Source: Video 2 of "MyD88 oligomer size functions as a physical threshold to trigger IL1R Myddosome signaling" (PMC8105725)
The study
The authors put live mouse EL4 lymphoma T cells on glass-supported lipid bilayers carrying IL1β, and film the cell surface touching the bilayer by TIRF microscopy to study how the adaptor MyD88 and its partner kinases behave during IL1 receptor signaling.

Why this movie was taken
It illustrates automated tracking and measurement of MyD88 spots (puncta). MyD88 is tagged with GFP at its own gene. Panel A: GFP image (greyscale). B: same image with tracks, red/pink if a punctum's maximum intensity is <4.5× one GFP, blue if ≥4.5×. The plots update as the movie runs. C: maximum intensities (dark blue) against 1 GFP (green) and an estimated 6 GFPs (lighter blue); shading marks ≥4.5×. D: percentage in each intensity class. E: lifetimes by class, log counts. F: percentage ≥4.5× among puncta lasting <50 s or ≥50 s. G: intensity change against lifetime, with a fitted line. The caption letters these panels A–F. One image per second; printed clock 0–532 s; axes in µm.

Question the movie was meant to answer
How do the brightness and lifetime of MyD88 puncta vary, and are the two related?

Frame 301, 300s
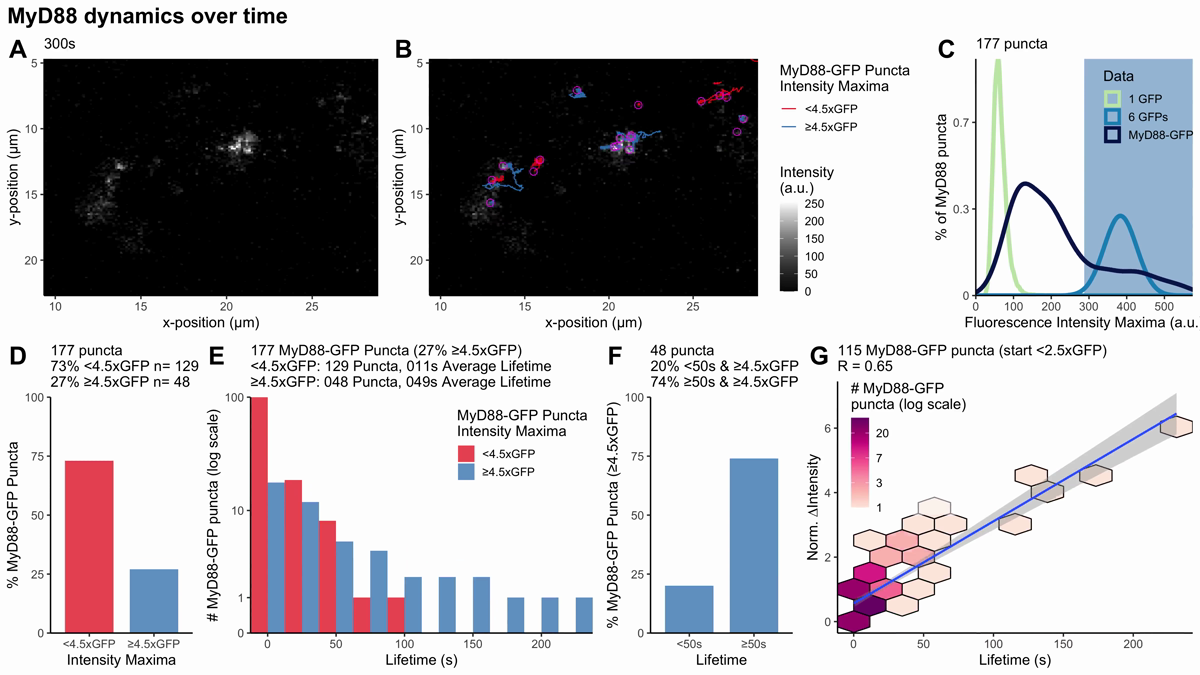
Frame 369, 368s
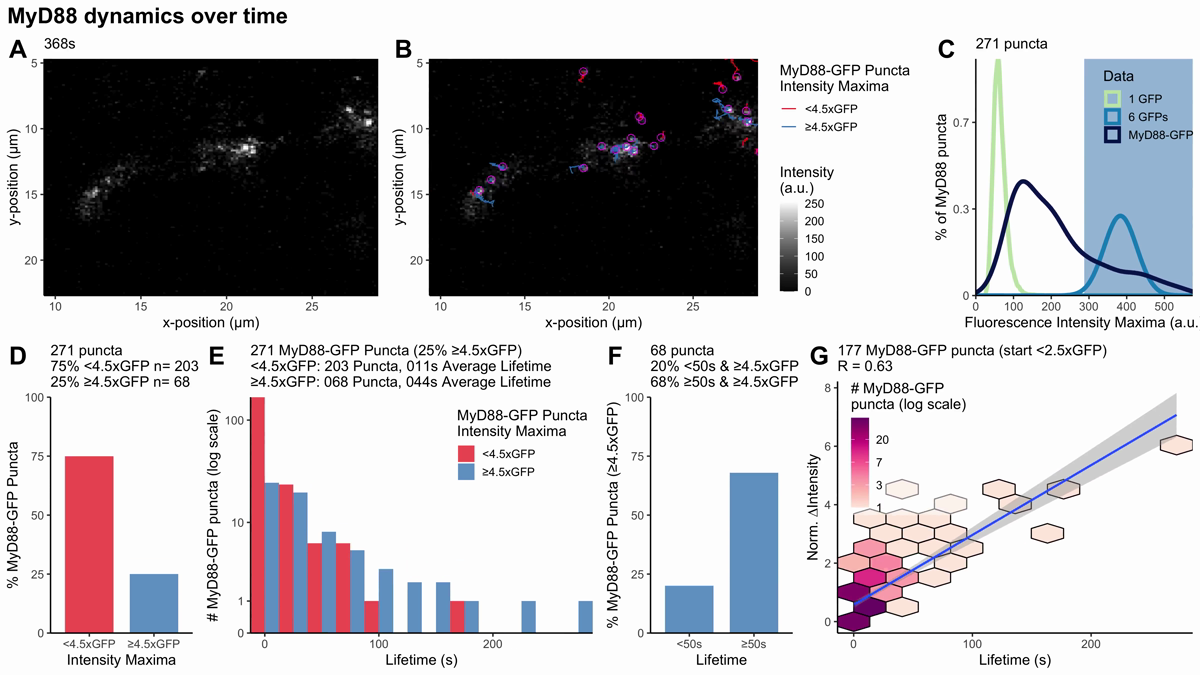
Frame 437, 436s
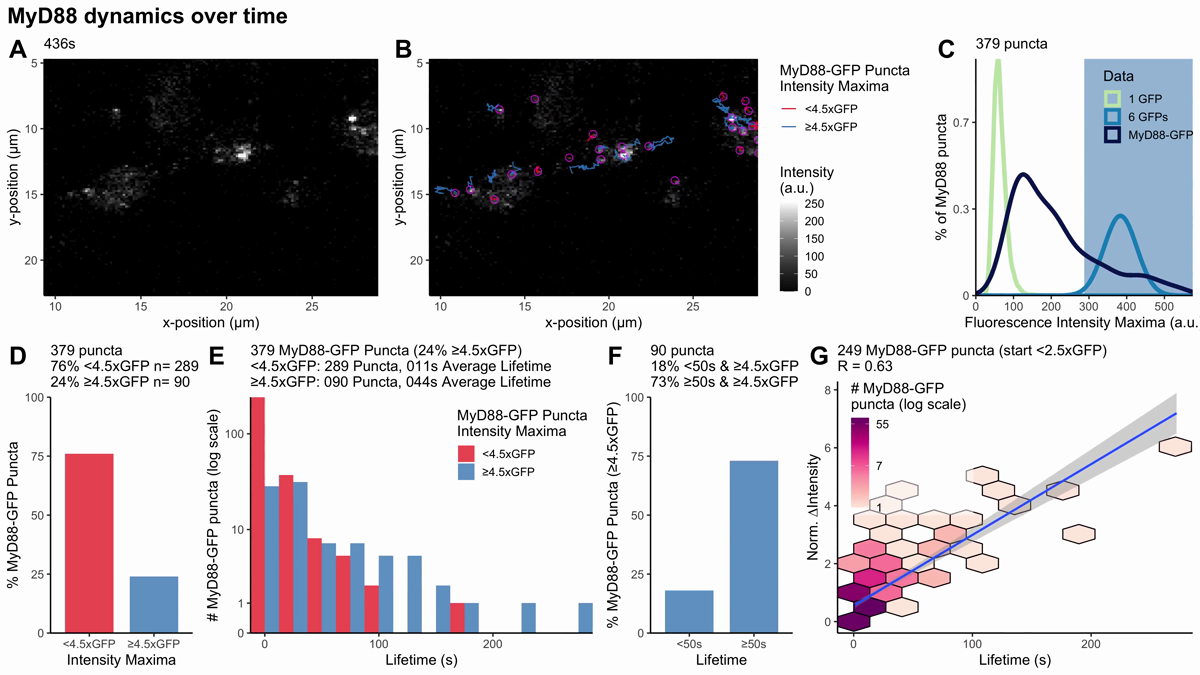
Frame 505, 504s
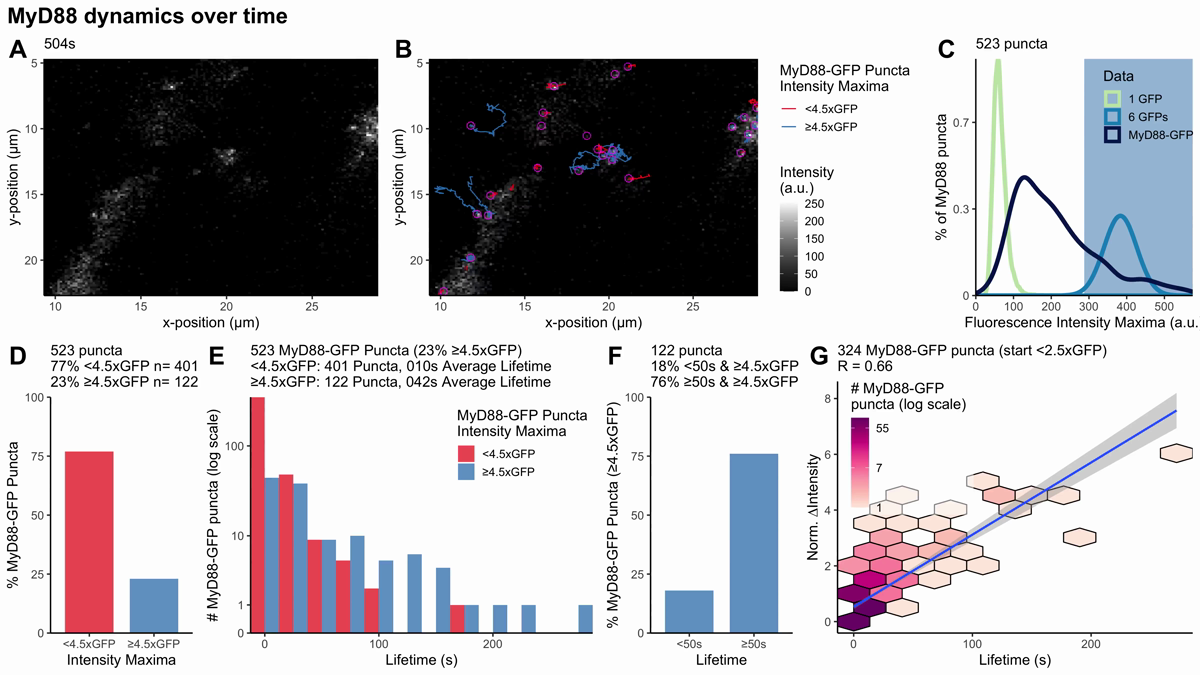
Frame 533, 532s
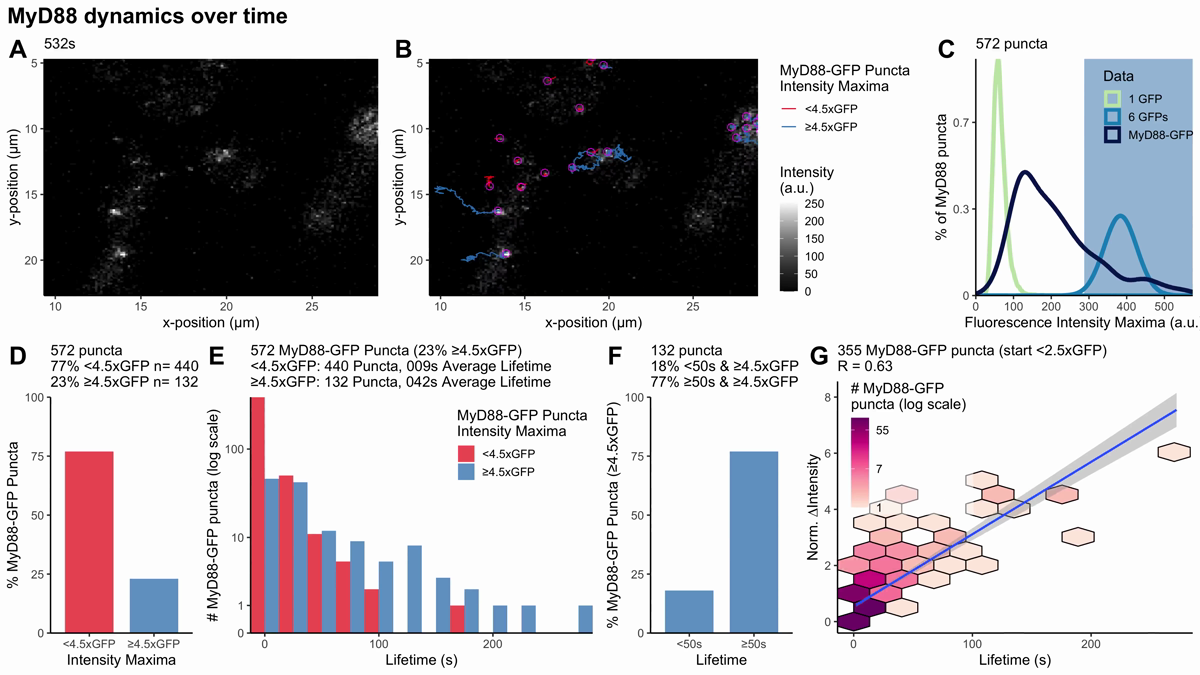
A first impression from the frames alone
Assemblies of both sizes seem to become more stable with age, so surviving early may matter as well as size. Seen: reading the final log histogram (bins about 25 s wide, the first covering about 0–12 s), large puncta fall roughly 46, 42, 12, 9, 5, 8 and small ones roughly 370, 50, 11, 6, 2. These approximate counts agree with the ≥50 s percentages. Inference: the apparent loss rate of large puncta roughly halves after about 40 s. For small puncta it falls about three-fold after the first 12 s, to only about twice that of large puncta of the same age. A late step such as kinase loading could lock in survivors of either size. A mixture of stable and unstable complexes would also look like this.

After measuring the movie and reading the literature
Early loss of MyD88 spots: stabilization not shown
In this movie young MyD88 spots do drop out faster than old ones, but for large spots 108 of 115 tracked ends fall in crowded patches where most leave a spot behind, so the plot does not show that assemblies lock in with age, although some real early loss cannot be excluded.

What could not be tested comes first: whether loss falls when the kinase arrives, and whether the age effect survives in the original tracks. One test, letting size change with time, went against a pure size explanation.

MyD88 is the adaptor that clusters under activated IL1 receptors. The first reader saw that surviving spots seem to vanish more slowly and suggested a late locking step. The observation is correct. Large spots are lost at about 0.03 per second before 37 s and 0.0135 afterwards. Small spots fall from 0.15 to 0.05 after 12 s, then change little.

I rebuilt the tracks from the circles drawn on the movie. Of 115 countable large ends, 108 were crowded; 79% of large track-time was crowded too, giving a rate about four times that of lone spots. Of 140 large tracks, 128 began beside another track. At crowded large ends with usable contrast, a spot remained in 32 of 53, against 104 of 140 control moments. The same test shows clear loss for lone small spots, 6 of 24 against 20 of 26. So most crowded large ends look like merging or mis-linking, which fits the fusion and fission in Fig S2.

Not all evidence agrees. Alternative linking gives 49 of 78 against 120 of 157, a significant shortfall, and fewer young than old ends keep a spot. Lone large spots also lose faster when young, on seven events. Loss falls with age before and after a spot becomes large, and after allowing for brightness and crowding. Bridging gaps does not flatten the small-class fall. Hidden variety among tracks or true aging would both do this. My own tracker gives a flat small-class rate in this movie and, in Video 6, no early large-class fall in three fields. Video 3 does slow steeply.

The kinase idea fares worst. The paper reports longer large-spot lifetimes without IRAK4, similar small-spot lifetimes across genotypes, and no effect of an inhibitor. Few short-lived spots carry either kinase. Arrival times near the breakpoints are only suggestive.

The source paper already plots these histograms and explains them by size, without fitting loss by age. Related papers show merging, kinase-dependent IRAK1 binding and two-speed TLR4 lifetimes. I put kinase-independent maturation at 15%. These counts come from one movie.

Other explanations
(1) Locking by IRAK4/IRAK1 loading, about 5%. For: arrival means 14.4±12.3 s and 41.3±37.5 s lie near the breakpoints. Against: the paper reports longer large-spot lifetimes in IRAK4 KO, similar small-spot lifetimes in WT and both KOs, and no lifetime change with IRAK4 inhibitor (Fig 6E; Fig S5G). About 1% of under-50 s puncta carry IRAK4 and 0.7-4% IRAK1. The late fall is present in V6 IRAK4 KO. Loss against kinase arrival was not measured.
(2) Kinase-independent maturation, about 15%. For: all the age effects listed as against in the best explanation. Against: inseparable from mixture here; small-class fall absent with my tracker in this movie (0.129, 0.115, 0.127) and weak in V6 to 37 s.
(3) Class set by the whole-track maximum: colours are retroactive (1 of 44 long blue tracks red at age 8). It can shape the large-class curve but not the small-class fall; decline remains with time-updated size. Not sufficient alone.
(4) Censoring or movie-time drift: minor; 11 large and 11 small tracks unfinished, movie-time coefficient 0.01, interval -0.07 to 0.08.

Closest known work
Nearest: PMC8105725 (source; opened in passages and figures): same histograms, unstable small and stable large oligomers, IRAK4 KO lifetimes. Left over: the age-dependent loss at a given brightness, whose cause is unresolved here.
PMC10561168 (EMBO Rep 2023, opened in passages): same assay; puncta merge and split; 50 s lifetime classes relate to TRAF6/HOIL1. No age-dependent loss in passages read.
PMC13687090 (Nat Commun 2026, opened in passages): IRAK4 autophosphorylation stabilizes IRAK1/2/3 incorporation, lifetimes split at 30 s; concerns kinase binding, not MyD88 spot loss.
PMC5825206 (eLife 2018, opened in passages): TLR4 Myddosome lifetimes at 30 s per frame; many vanish in one frame, a proportion are slower.
PMC6781453 and PMC9718779: abstracts only.

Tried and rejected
Class-by-maximum as the whole cause: rejected. Brightness and crowding as the whole cause: rejected, age term remains. Wide-window site test: kept only as weak support because neighbours contaminate it; repeated with local contrast. Lone large ends as a positive control: too few (6; 1 with usable contrast), lone small ends used instead. Linking without gaps: 749 tracks, too few long ones. Gap bridging as the cause of the small-class fall: not supported; relative fall persists. Own tracker on panel A: absolute rates not comparable. Kinase-resolved loss in V3/V4: not measured.

